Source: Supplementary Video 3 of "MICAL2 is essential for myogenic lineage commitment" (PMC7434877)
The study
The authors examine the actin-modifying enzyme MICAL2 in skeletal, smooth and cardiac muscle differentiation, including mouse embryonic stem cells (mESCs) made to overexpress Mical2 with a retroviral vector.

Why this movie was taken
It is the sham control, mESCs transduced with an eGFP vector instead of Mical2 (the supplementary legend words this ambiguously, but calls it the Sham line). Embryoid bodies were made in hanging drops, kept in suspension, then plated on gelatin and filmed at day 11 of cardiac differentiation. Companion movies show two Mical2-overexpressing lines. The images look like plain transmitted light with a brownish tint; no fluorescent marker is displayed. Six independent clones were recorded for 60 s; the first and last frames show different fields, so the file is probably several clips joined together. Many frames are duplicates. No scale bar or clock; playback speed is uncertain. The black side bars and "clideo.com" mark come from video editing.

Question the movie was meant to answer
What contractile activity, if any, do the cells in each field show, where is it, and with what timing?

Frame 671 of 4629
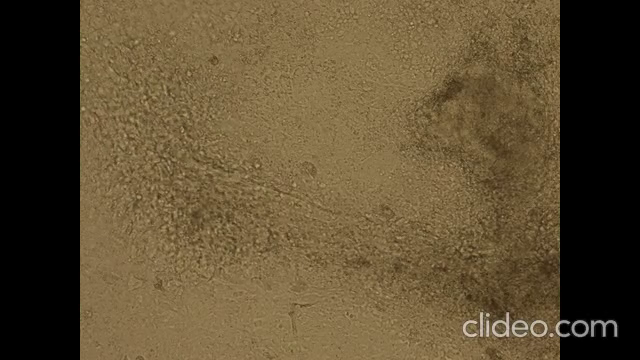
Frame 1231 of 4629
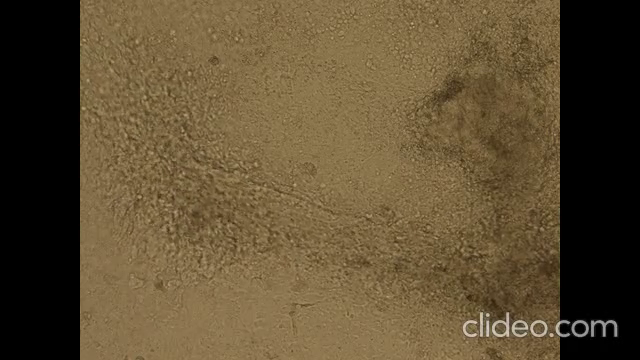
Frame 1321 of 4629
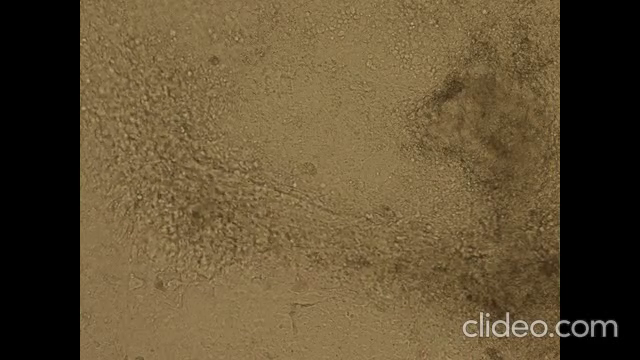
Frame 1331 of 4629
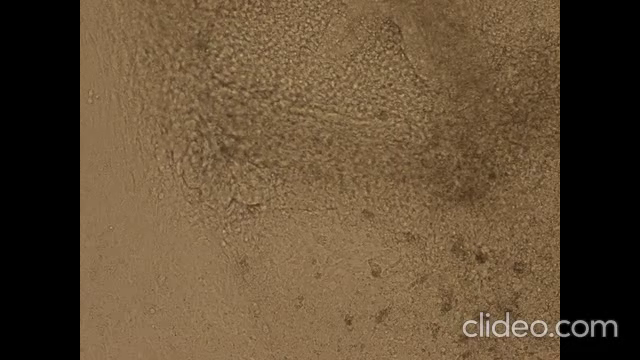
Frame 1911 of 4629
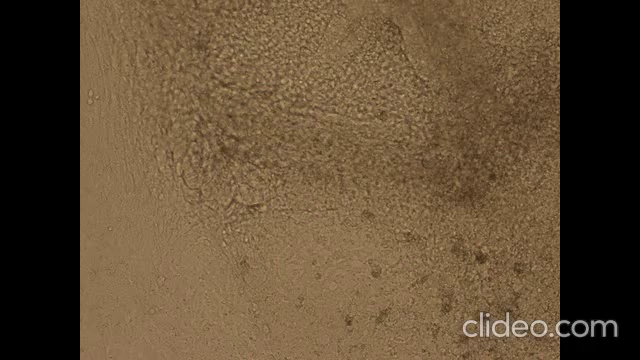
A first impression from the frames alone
The two ends of a beating strip contract slightly out of step within each beat. In the second field the ridge is sometimes fully drawn in while the looser region is still moving, and at other moments the ridge has let go while the looser region is still shortened. The third field shows a similar offset between the thick area and the corner. A lag that can be seen over one field would imply slow spread of excitation, as expected of immature, poorly coupled cardiomyocytes, with the thicker end probably leading. The lag is supported at several sampled moments, but its direction is reconstructed. Slower twitching at one end, or slack tissue being dragged late, could look the same.

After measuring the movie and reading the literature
Beating strips shorten one end before the other
In two patches of heart-like cells grown from mouse stem cells, the two ends of the beating strip take turns within a beat: at some moments one end is shortened while the other is stretched, and at other moments the reverse.

Beating outgrowths from mouse embryonic stem cells are usually scored by rate alone. Here the question was whether the two ends of a beating strip act together.

Two tests this claim would need could not be run: recording excitation at both ends, and tracking every original frame. What follows is about shortening, sampled at every eighth frame.

In both clips named by the first reader the ends are out of step. In clip 3 the thick side is short while the corner is lengthened in 2 of 24 active samples, and the corner is short while the thick side is slack in 15. In clip 2 the matching counts are 3 and 8 of 20. At frame 1673 the thick side is shortened by 2.1% and the corner stretched by 1.4%; at 1401 the outer corner is still at -5.7% with the thick side slack. Resting noise is about 0.1%, and a second, independent tracker agrees. Across all three movies 7 of 20 clips show mutual dissociation and 9 show none, so it belongs to some outgrowths, not to the sham line.

Which end leads is inferred. In clip 3 the corner's length changes abruptly on one side of the beat and creeps on the other; contraction is normally the abrupt side, and a 25-frame period gives about 26 beats per clip, within the published range. That favours the thick end. But an 11.76-frame period fits equally and reverses the order, and motion blur gives no help in clip 3. In clip 2 twitch shape and blur favour the ridge, whereas a regular beat at the published rate puts the loose end first. I count that direction as barely better than open.

The cause is also untested. Pure drag fails, because the corner and loose end are shortened when the other end has let go. Simultaneous excitation with different twitch speeds remains possible: in clip 3 onset differs by about one encoded frame and release by about four. Much of what the eye sees is therefore release, not onset. Slow conduction is compatible, since mouse stem-cell strands conduct slowly, but with no clock or scale no speed can be given.

The source paper reports rate and region-averaged calcium; Fig. 3 and Supplementary Figs. 4 and 5 show no spatial timing. The nearest paper opened describes staggered contraction and relaxation in human cell sheets. What is left as new is a strain sequence in two mouse outgrowths: real, but an ordinary case of a known kind.

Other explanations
(1) Simultaneous excitation with one end rising and releasing faster, about 30%. For: onset offset only about one frame against about four for release. Against: early samples show the corner lengthened, not slightly shortened; but a weak early pull could be hidden by stretch, so not excluded.
(2) Slack tissue dragged late, under 5% as sole cause. Against: the corner or loose end is shortened while the thick side is slack in 15 of 24 and 8 of 20 active samples. Drag probably does cause the stretches.
(3) Two separate pacemakers, about 5%. Against: samples follow one sequence; neighbours on the loop predict segment strain with R2 0.88-0.95 (clip 3) and 0.71-0.96 (clip 2), shuffled 95% limit at most 0.19. This is partly circular, since the order comes from the same motion.
(4) Rolling shutter, blending or compression, under 5%. Row readout cannot exceed a fraction of a frame; two trackers agree.
(5) Reversed order through aliasing: about 15% clip 3, 40% clip 2. Affects direction, not the fact of being out of step.

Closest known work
Nearest: PMC7511828 (opened at passages). Human iPSC cardiomyocyte sheets, motion vectors with field potentials: excitation spread one way, contraction began at several sites, relaxation from the centre, with a suggestion of passive stretch. Same: motion reveals staggered contraction and relaxation. Differs: human, sheets, 150 Hz, electrodes.
PMC4585316 (opened at passages): mouse embryonic SCM strands conduct at 5.5 +/- 1.5 cm/s against 34.9 in primary cells. Same: slow spread in mouse cells. Differs: electrical, paced, patterned.
PMC10716988 (opened at passages): early-activated ventricular wall shortens, then is stretched by the late wall. Same: the strain order, if the thick end leads. Differs: patients and model.
PMC5805275 (abstract only): method.
Left as new: the segment-by-segment strain sequence in two unpatterned mouse embryoid-body outgrowths.

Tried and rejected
Folding on one fixed period: beats jitter and 8-frame sampling leaves two candidate periods, so samples were ordered along the motion loop. In clip 2 the pairs 889/897 and 1305/1313, eight frames apart, suit either a short period with ridge first or a long one with loose end first. Motion blur as a direction test: supports the ridge-first order in clip 2, uninformative in clip 3. Intermediate frames: not retrievable. First null contaminated by moving frames, reaching 5-6 in the target clips, replaced. First mode analysis included the side bar. Conduction speed not calculated: no scale or clock.

